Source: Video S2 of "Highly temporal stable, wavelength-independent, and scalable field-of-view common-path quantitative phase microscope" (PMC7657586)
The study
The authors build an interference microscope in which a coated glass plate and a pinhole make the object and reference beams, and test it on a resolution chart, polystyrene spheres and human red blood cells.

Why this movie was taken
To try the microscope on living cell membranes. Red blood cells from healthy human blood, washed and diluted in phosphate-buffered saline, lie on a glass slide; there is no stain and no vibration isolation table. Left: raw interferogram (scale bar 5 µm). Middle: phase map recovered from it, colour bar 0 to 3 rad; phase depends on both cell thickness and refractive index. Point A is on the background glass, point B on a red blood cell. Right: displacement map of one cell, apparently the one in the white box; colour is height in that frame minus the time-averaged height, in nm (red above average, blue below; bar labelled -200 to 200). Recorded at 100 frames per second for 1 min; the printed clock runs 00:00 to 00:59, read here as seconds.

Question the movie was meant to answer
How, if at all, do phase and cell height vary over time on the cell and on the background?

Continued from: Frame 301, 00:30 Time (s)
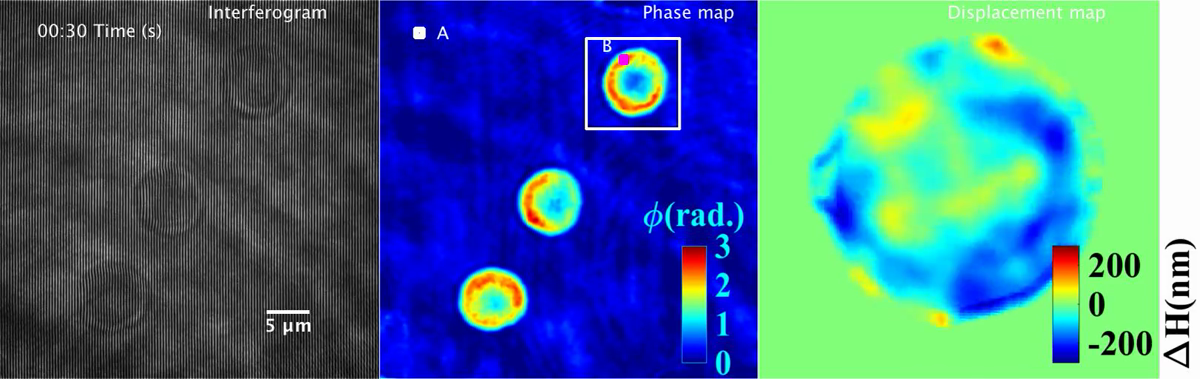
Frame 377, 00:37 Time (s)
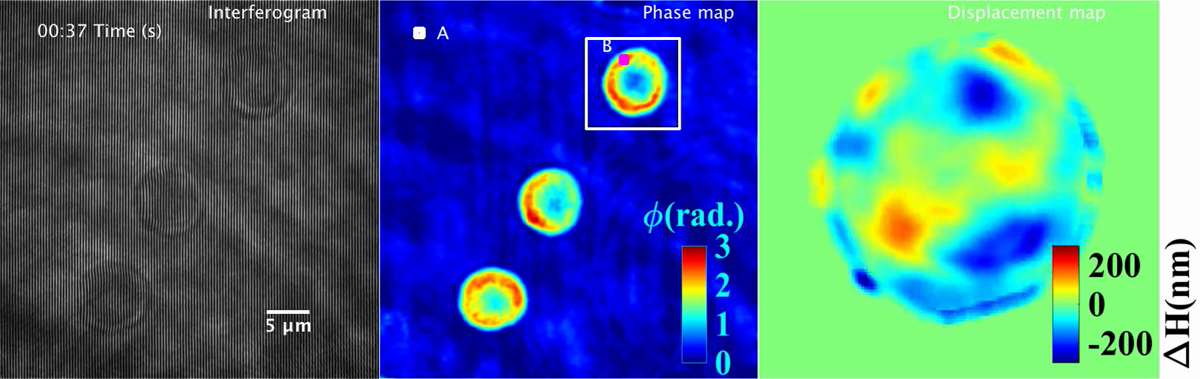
The boxed cell swings the rim opposite B from deeply thinned to strongly thickened and back within about 7 s, so the reversal near 20 s was not a one-way change. The low there condenses into a pit beyond -200 nm at 31 s, then fills. Just before 34 s a raised crescent lies inside a deeply lowered edge, and it approaches or exceeds the scale by 35 s. It collapses within about a second, and a trough replaces it by 37 s.

The raised inner rim and low edge look like a slide toward B's side, but the outline is then only 10-20 nm from its average place, too little for a swing of over 400 nm. The phase on that rim rises and falls by about 0.25 rad with the height, so bending of the membrane and spectrin network, with haemoglobin solution entering and leaving the rim, fits better. On one neighbouring flank the high edge and low inner slope also invert, as the outline drifts about 20 nm away from that flank; a small slide may add there. The widespread drop at 36 s has no counterpart in the phase map's average, so it is probably an offset in the height map. The discs and A look unchanged.

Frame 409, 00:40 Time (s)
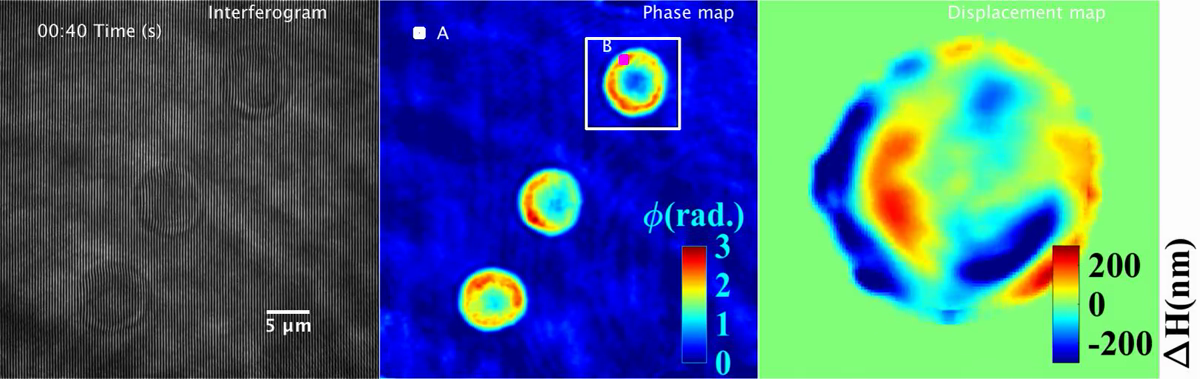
The boxed cell rocks or slides at its margin, with local bending on top. Near 38 s the edge opposite B rises beyond 200 nm while the rim inside it deepens into a trough and one flank's inner slope thickens. By 39 s that edge has fallen, the low zone has moved outward into an arc along it, and the thickened slope has weakened. By about 40 s much of the edge rises again and the trough returns inside it.

The interval ends with one flank's edge deeply low and its inner slope high, while the far flank is high outside the trough. A disc displaced away from the first flank would give this pairing, so my preference for bending at 37 s does not extend to 40 s. Gains and losses now look more balanced, leaving less need for a phase offset. However, the thickened slope breaks into changing mounds, so the membrane and spectrin network probably also bend. The discs and A look unchanged.

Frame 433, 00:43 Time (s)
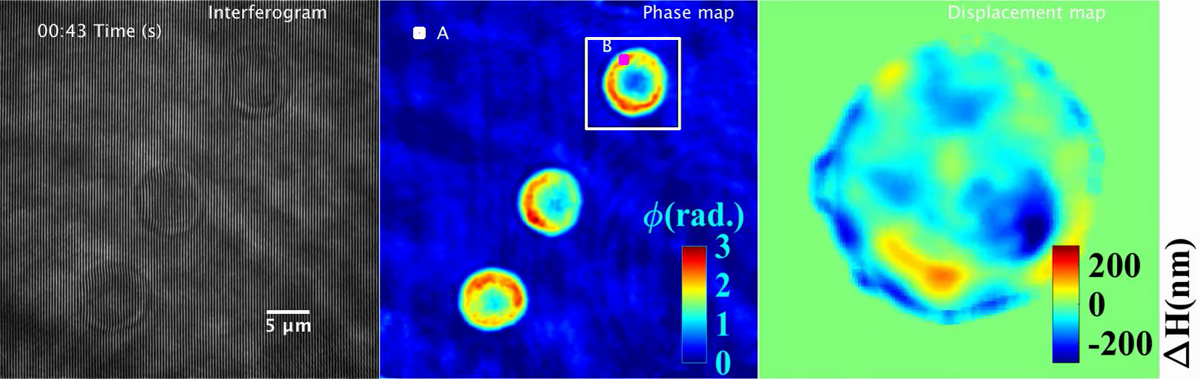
The boxed cell holds its sideways imbalance for about 2 s, then largely relaxes before thinning slightly over much of its surface. The first flank keeps a low edge beside a high inner slope, and the far edge stays high, as a displaced disc would give; the outline then moves back by about 40 nm. Yet the trough opposite B mostly fills at 41 s and deepens again at 42 s while that far edge remains raised. My last note was therefore too quick to fold the trough into the slide; local bending of the membrane and spectrin network probably shapes it.

The thickened slope also condenses into a mound, stretches into a band, splits in two and fades. By 43 s, a compact pit remains near the far flank and a new mound lies inside a low edge between that pit and the first flank. Haemoglobin solution could move between such areas. The final widespread fall takes the dimple down along with the rim and does not appear in the phase map's average, so it is probably an offset in the height map rather than lost volume. The discs and A look unchanged.

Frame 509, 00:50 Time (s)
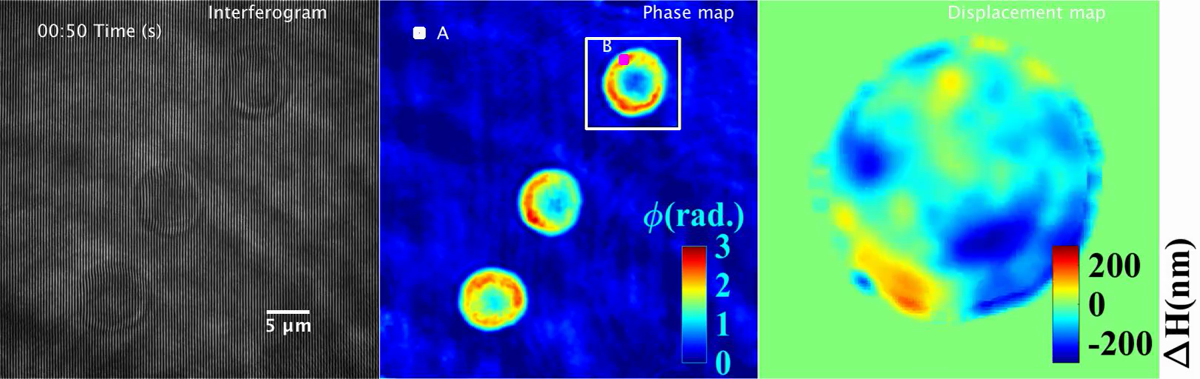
The boxed cell thins the rim opposite B almost to the limit of the scale, then rocks or slides at its margin. The pit nearly fills by 44 s, but within half a second a broad, oval low opens there, averaging near -290 nm at 45 s, the deepest so far on that rim, with the edge outside it high. It then thins into an arc. By 47 s the low has retreated to the far flank, beside a raised edge, while the neighbouring edge between it and the first flank is deeply low with a mound inside.

About a second later that edge swings to high, and a low crescent beyond -200 nm lies inside it. B's side shows the inverse, a high inner slope and low edge, and the outline has moved about 65 nm away from B, so this is a real, brief slide.

The outline is back near its average place by 50 s, leaving both edge and inner rim low opposite B, which a slide cannot give. Local bending of the membrane and spectrin network therefore probably shapes the trough. The last widespread drop takes the dimple down too and is absent from the phase map's average, so it is probably an offset in the height map. The discs and A look unchanged.

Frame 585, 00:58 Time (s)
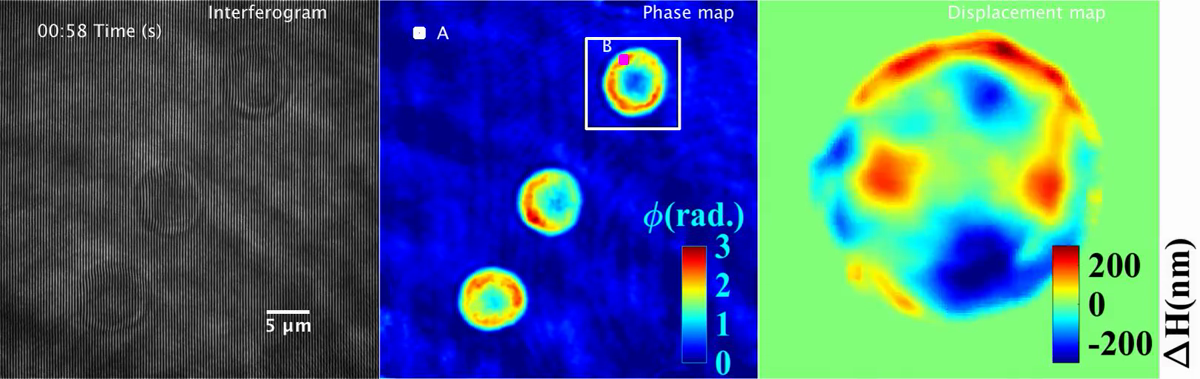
The boxed cell keeps its margin opposite B thinned throughout this interval while the rest of its surface changes around that low. The trough widens at 53 s, condenses toward one flank at 54 s and stretches toward the other at 55 s. At about 56 s it moves outward into a deep strip along the edge as the inner rim partly recovers, then spreads back over the rim beyond -200 nm by 57-58 s.

From about 57 s, B's side has a high edge with a low slope inside and the opposite edge is low, and the outline sits 40-50 nm toward B, so a slide toward B is part of this. By 58 s, however, two mounds stand on opposite flanks, between the trough and a smaller pit inside B's edge. A slide makes opposite sides differ, so this paired pattern favours bending of the membrane and spectrin network, probably with haemoglobin solution moving from the lows into the mounds.

This rim was high before 20 s and mostly low afterward. The glass just outside it stays near the same phase, so a slow change of cell shape probably underlies the faster changes. The discs and A look unchanged.

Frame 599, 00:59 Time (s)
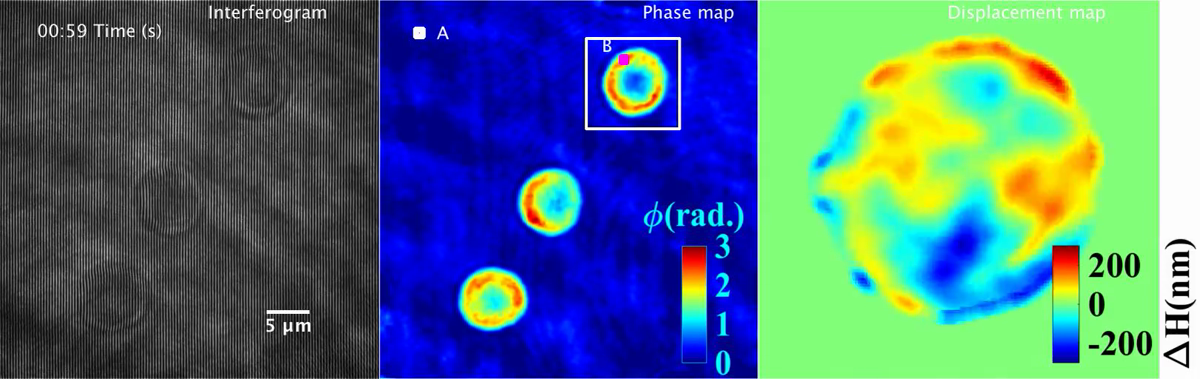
The boxed cell keeps its margin low opposite B to the end of the record while the rest of the surface partly relaxes. The pit inside B's edge shrinks to a shallow low. One flank mound briefly stretches into a band reaching the edge near B and then fades to weak patches; the other spreads and ends as a hook beside the trough. Both flanks are thickened again shortly before 59 s, which modestly supports bending of the membrane and spectrin network.

The trough narrows, broadens and finally points toward the dimple, leaving a separate low strip at the edge. That strip, the hook inside it and the raised edge near B fit a slight slide, and the outline still sits about 40 nm toward B, but the inward trough needs bending as well. The cell rises mid-interval by about 70 nm, dimple included, without any rise in the phase map's average, so that rise is probably an offset in the height map.

Over the minute, the rim's height wanders by hundreds of nanometres around a lasting disc. A stays steady to a few thousandths of a radian, but the glass next to this cell, on B's side and the far flank, brightens in phase by about 0.1 rad over the record, so A understates the drift near the cell. The cause of the motion remains unresolved.

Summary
A red cell is a haemoglobin solution held by a lipid bilayer on an elastic spectrin-actin network, so it can deform without losing its shape. All three cells kept their overall forms for the minute, and the boxed cell's outlined area varied by under 1%, while its height map changed continually, most on the rim and least at the dimple centre. From 0 to 19 s the rim opposite B was high, with a recurring low on one inner slope that deepened into a pit at 10 s. Around 20 s that rim fell by over 400 nm in little more than a second. It stayed low for several seconds, rose strongly by 35 s, fell again by 37 s, reached its lowest at 45 s and was mostly low until 59 s. Phase on that rim follows its height closely, with falls of 0.25-0.3 rad, while the glass just outside changes much less, so the thinning is real; bending of membrane and skeleton is its best explanation. The cell also slides, but its outline moves by no more than about 70 nm from its average place, most clearly at 9, 40, 48 and 57-59 s. This accounts for some high and low edges and not for the rim or inner slopes. Widespread rises and falls of 40-70 nm mostly do not appear in the phase map's average and are probably an offset made when phase was turned into height.

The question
Both vary, but the cell varies more. Within about 1.5 s, the phase on each of the three cells fluctuates by about 0.03 rad at a typical point, against 0.01 rad on the glass. In the boxed cell the typical height fluctuation is about 55-60 nm on this fast scale, including some noise, and 93 nm over the whole minute, because slow changes lasting seconds to tens of seconds are added. The frames at 3 s (high crescent), 10 s (pit), 37 s and 45 s (lows opposite B) show them. The glass around A is steady to about 0.004 rad, but the glass beside the boxed cell, on B's side and the far flank, drifts upward by about 0.1 rad, equal to roughly 200 nm of cell, mostly in the first 30 s. A is therefore too optimistic a control for slow change near this cell, though it does not undermine the fast fluctuations. The displacement map is uniform outside the cell, probably masked, and gives no background control. In a companion recording the common-path fringes stay within 0.013 rad (standard deviation) for a minute, against 0.29 rad for a non-common-path instrument.

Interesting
1. The rim opposite B switched from thick to thin near 20 s, swelled again by 35 s and thinned by 37 s, with the outline nearly still at 20 and 35 s. The skeleton may relax slowly between shapes, or a contact with the glass may pin and release part of the membrane; the change is clear, the cause is a guess. Interference reflection imaging of the contacts, on adhesive and non-adhesive glass, would test this.

2. The fast part is of ordinary flicker size: healthy human cells averaged 55 nm in another phase-imaging study (PMC5430658). What is unusual is the slow part on the rim. Whether ATP drives flicker is disputed; one study of discocytes found its role questionable (PMC3416845), another saw ATP enhance non-thermal behaviour (PMC4600712). Fixed cells, and ATP depletion followed by restoration, would separate noise, thermal and active motion here.

3. The middle cell stays thicker along one side from 0 to 59 s. The asymmetry is clear, but it could be stable tilt, adhesion strain or an intrinsically uneven cell shape. Tomographic phase imaging, or following the cell after detaching and turning it, would distinguish these.

